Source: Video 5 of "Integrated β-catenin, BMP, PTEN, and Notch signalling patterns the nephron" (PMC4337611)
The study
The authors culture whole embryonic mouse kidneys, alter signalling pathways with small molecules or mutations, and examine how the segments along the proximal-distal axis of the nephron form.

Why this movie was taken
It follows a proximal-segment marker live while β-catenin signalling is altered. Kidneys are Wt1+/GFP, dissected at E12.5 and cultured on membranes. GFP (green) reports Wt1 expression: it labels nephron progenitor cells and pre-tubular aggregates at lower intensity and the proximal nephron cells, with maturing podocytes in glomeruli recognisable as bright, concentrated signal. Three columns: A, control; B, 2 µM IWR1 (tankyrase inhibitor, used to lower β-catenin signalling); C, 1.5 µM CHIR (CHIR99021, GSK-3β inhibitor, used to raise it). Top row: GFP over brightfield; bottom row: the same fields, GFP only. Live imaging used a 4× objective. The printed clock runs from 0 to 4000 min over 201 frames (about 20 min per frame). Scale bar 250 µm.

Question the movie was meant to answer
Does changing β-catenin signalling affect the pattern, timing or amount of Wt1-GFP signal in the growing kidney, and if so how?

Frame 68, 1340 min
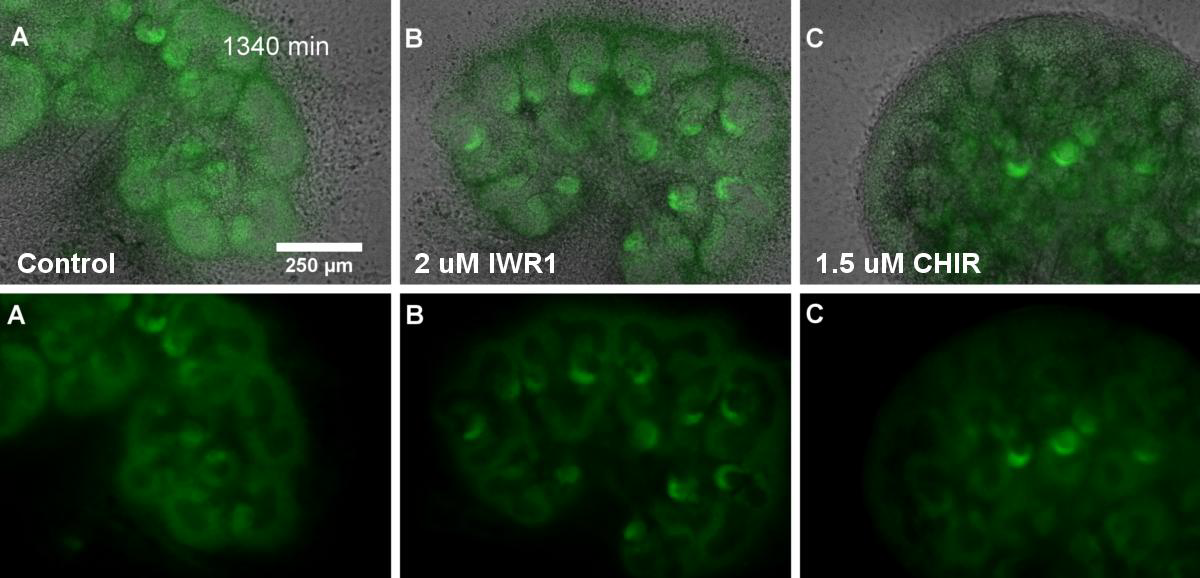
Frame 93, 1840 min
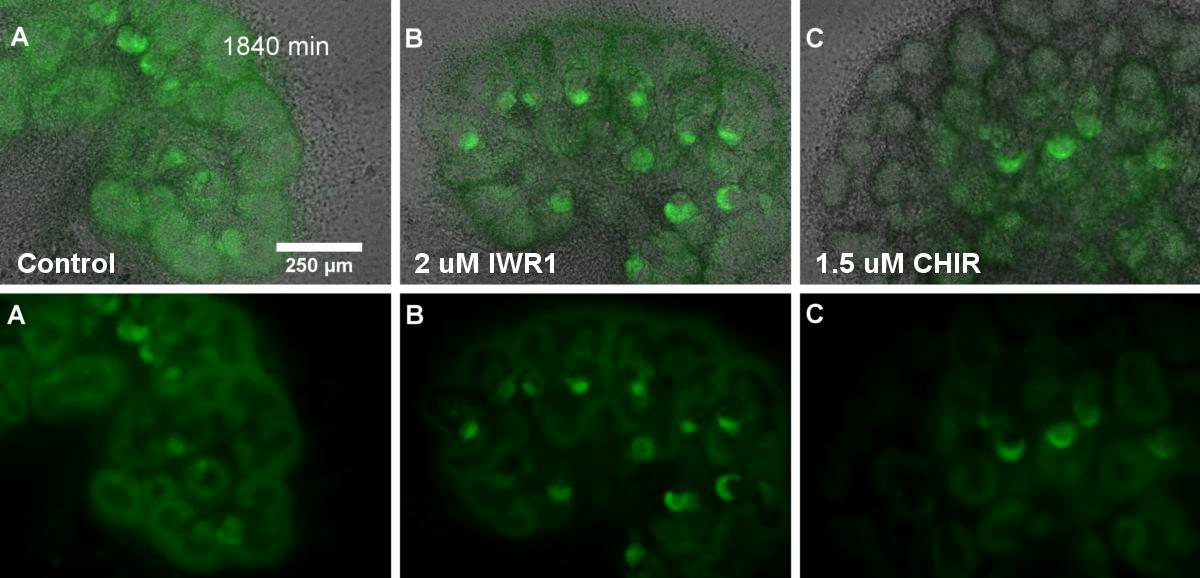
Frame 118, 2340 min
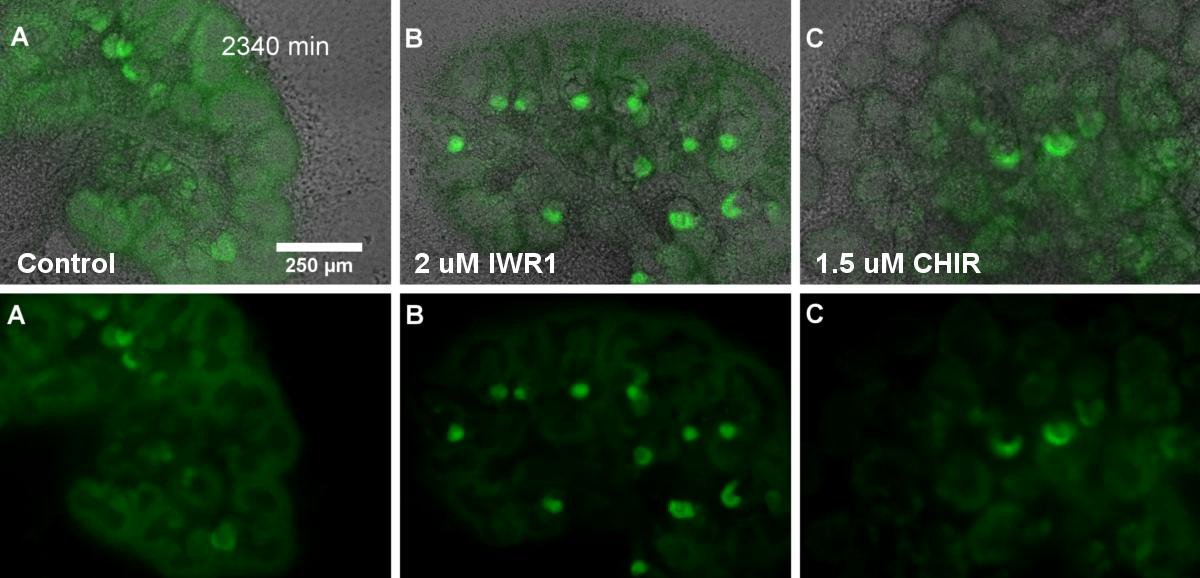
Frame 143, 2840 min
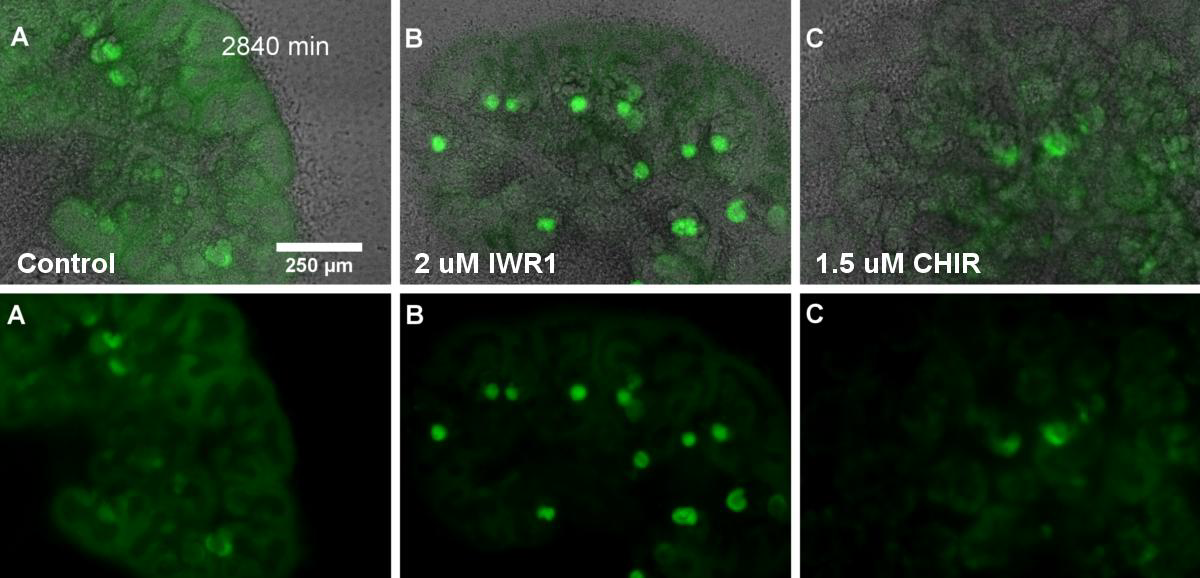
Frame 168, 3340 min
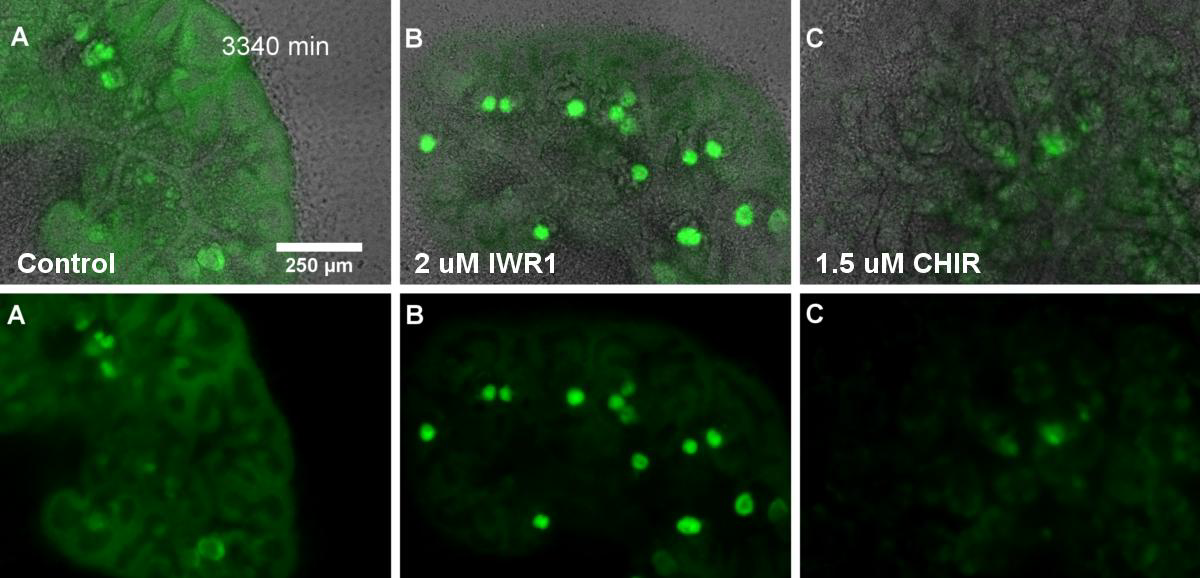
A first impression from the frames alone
Crowd of rounded Wt1-poor bodies appears, then loses its separate outlines. Seen: from about 1500-1600 min the smooth periphery resolves into many separate rounded bodies with barely detectable Wt1. From about 2500-2680 min their outlines blur together without bright Wt1 poles appearing. Established (companion movies): similar bodies under CHIR carry the Six2-lineage label. Inference: progenitors may aggregate in a near-synchronous wave without proximal polarity, and the bodies may later fuse, flatten, open into tubes or disperse. The notes explain their appearance better than their later loss of outline.

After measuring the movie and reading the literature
Ectopic nephron balls probably fold into tubules
When β-catenin signalling is raised in a cultured mouse kidney, round balls of nephron-forming cells appear around the edge and later seem to blur together; the paper already identifies such balls as ectopic nephrons, and its other movies and stains show them becoming lobed and tubular, although why the outlines fade in this one kidney is untested.

The cause of the fading could not be tested: the 4x widefield movie has no focus series, membrane label or lineage label, and shows one CHIR kidney. What can be seen is that its smooth outer rim gives way to many round bodies that later lose their crisp edges. Body-scale contrast in the outer zone peaks near 1840-1940 min and falls by roughly 40% by 2740 min, and 6 of 6 seeded bodies lose local contrast. Control and IWR1 cortex hardly change, so the whole field did not lose focus; a small dip in mid-scale detail leaves local blur possible. The fading starts nearer 2000 than 2500 min. Creases appear in the one body enlarged, and winding profiles later occupy the zone. Rescaled, many bodies are dim Wt1-GFP rings, the outermost faintest; none was seen to gain a bright podocyte-like pole.

Companion movies show what such bodies are. They appear in 4 of 4 movies opened and in none of the control panels. Six2-lineage label fills them, already at 780 min, and by eye they become lobed in 2 of 2 movies long enough. In the Lgr5 movie they also switch on Lgr5 and look like cauliflowers by 4260 min. They do not disperse.

Two measurements go against a simple story. In the Lgr5 movie body-scale contrast does not fall as bodies lobe, and outlines persist in 2 of 2 movies. Shape measures in the lineage movie stay flat, so lobing rests on the eye. Folding alone is therefore not enough; crowding and thinning of this explant probably help hide the edges. That is inference. Occasional fusion is not excluded.

The source paper already names these as ectopic nephrons from Six2+ progenitors with repressed proximal identity. Its figures show round then lobed lineage bodies at 24 and 40 h, PAX2, PAX8 and CDH1 in them, Lgr5 bodies round at 3000 and lobed at 4000 min, and an ectopic zone packed with winding CDH1+ tubules at 120 h. Of the reader's proposed fates, becoming tubules fits best. Later work shows high CHIR driving cadherin-dependent aggregation of isolated progenitors, and stabilised β-catenin blocking proximal fates in vivo.

I judge this an ordinary, published phenotype; only the fading in this one kidney goes unremarked, and it may be partly optical.

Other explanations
1. Local optical change only: explant thinning, loss of the bright-centre/dark-rim lens effect, or the outer rim leaving focus. For: smooth fade over about 800 min, 3 of 6 bodies still traceable, mid-band dip, outlines kept in 2 of 2 other movies. Against: other panels and the CHIR inner zone are largely stable, creases and tubular profiles appear. As sole cause about 0.22; as a contributor about 0.65. A focus series is needed and does not exist.
2. Neighbouring bodies fuse into shared epithelium. For: they crowd; in Video 3 labelled cover rises 0.24 to 0.36 while thresholded objects stay 22-28 after 1380 min (rough, because of threshold merging). Against: most bodies stay separate in Video 6 to at least 3360 min, by eye. About 0.05 as main cause; occasional fusion is not excluded.
3. Dispersal or death. Against: in 2 of 2 movies bodies persist and enlarge, and tubules fill the zone at 120 h. About 0.02.
4. Ureteric tips or stroma. Against: Six2-lineage label, and in Video 8 outer bodies lie detached from the ureteric tree. About 0.02 for the outermost; some central rings are probably tree-bound nephrons (inference).
5. Compression or display change. Against: fading is local to the outer CHIR zone. About 0.01.

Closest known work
Nearest: PMC4337611 (source, opened). Same movie and same bodies, identified as ectopic Six2-derived nephrons, with lobed and tubular later stages figured. Left as new: only the remark that outlines fade in Video 5, which is one kidney and of uncertain, partly optical cause.
PMC11463967 (opened, passages): high CHIR (5 µM) makes isolated mouse nephron progenitors aggregate into tight clusters, needing β-catenin and cadherins. Same aggregation step; differs in being cell culture with a 6 h time-lapse.
PMC6828815 (opened, passages): stabilised β-catenin in early nephrons prevents proximal tubules and glomeruli. Same loss of proximal fate; differs in being genetic and in vivo. It cites Kuure 2007, GSK-3 inactivation inducing nephron differentiation in isolated kidney mesenchyme (title only, not opened).
PMC11463962, PMC7924951 (abstracts only, not opened): dose-dependent CHIR effects on nephron progenitors.

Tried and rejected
The first whole-movie script ran out of memory; redone on selected frames. Video 3 segmentation gave flat solidity and perimeter ratio, so it does not demonstrate lobing; lobing is by eye. The 'near-synchronous wave' at 1500-1600 min is not supported as a start time: labelled bodies exist at 780 min in Video 3; their late appearance here may reflect when a thick rim thins enough (inference). The contrast test in Video 6 went against folding as a sufficient cause, and I lowered the probability. Whole-panel defocus, splicing and dispersal were set aside; local defocus could not be excluded. Searches showed no separate report of outline loss.

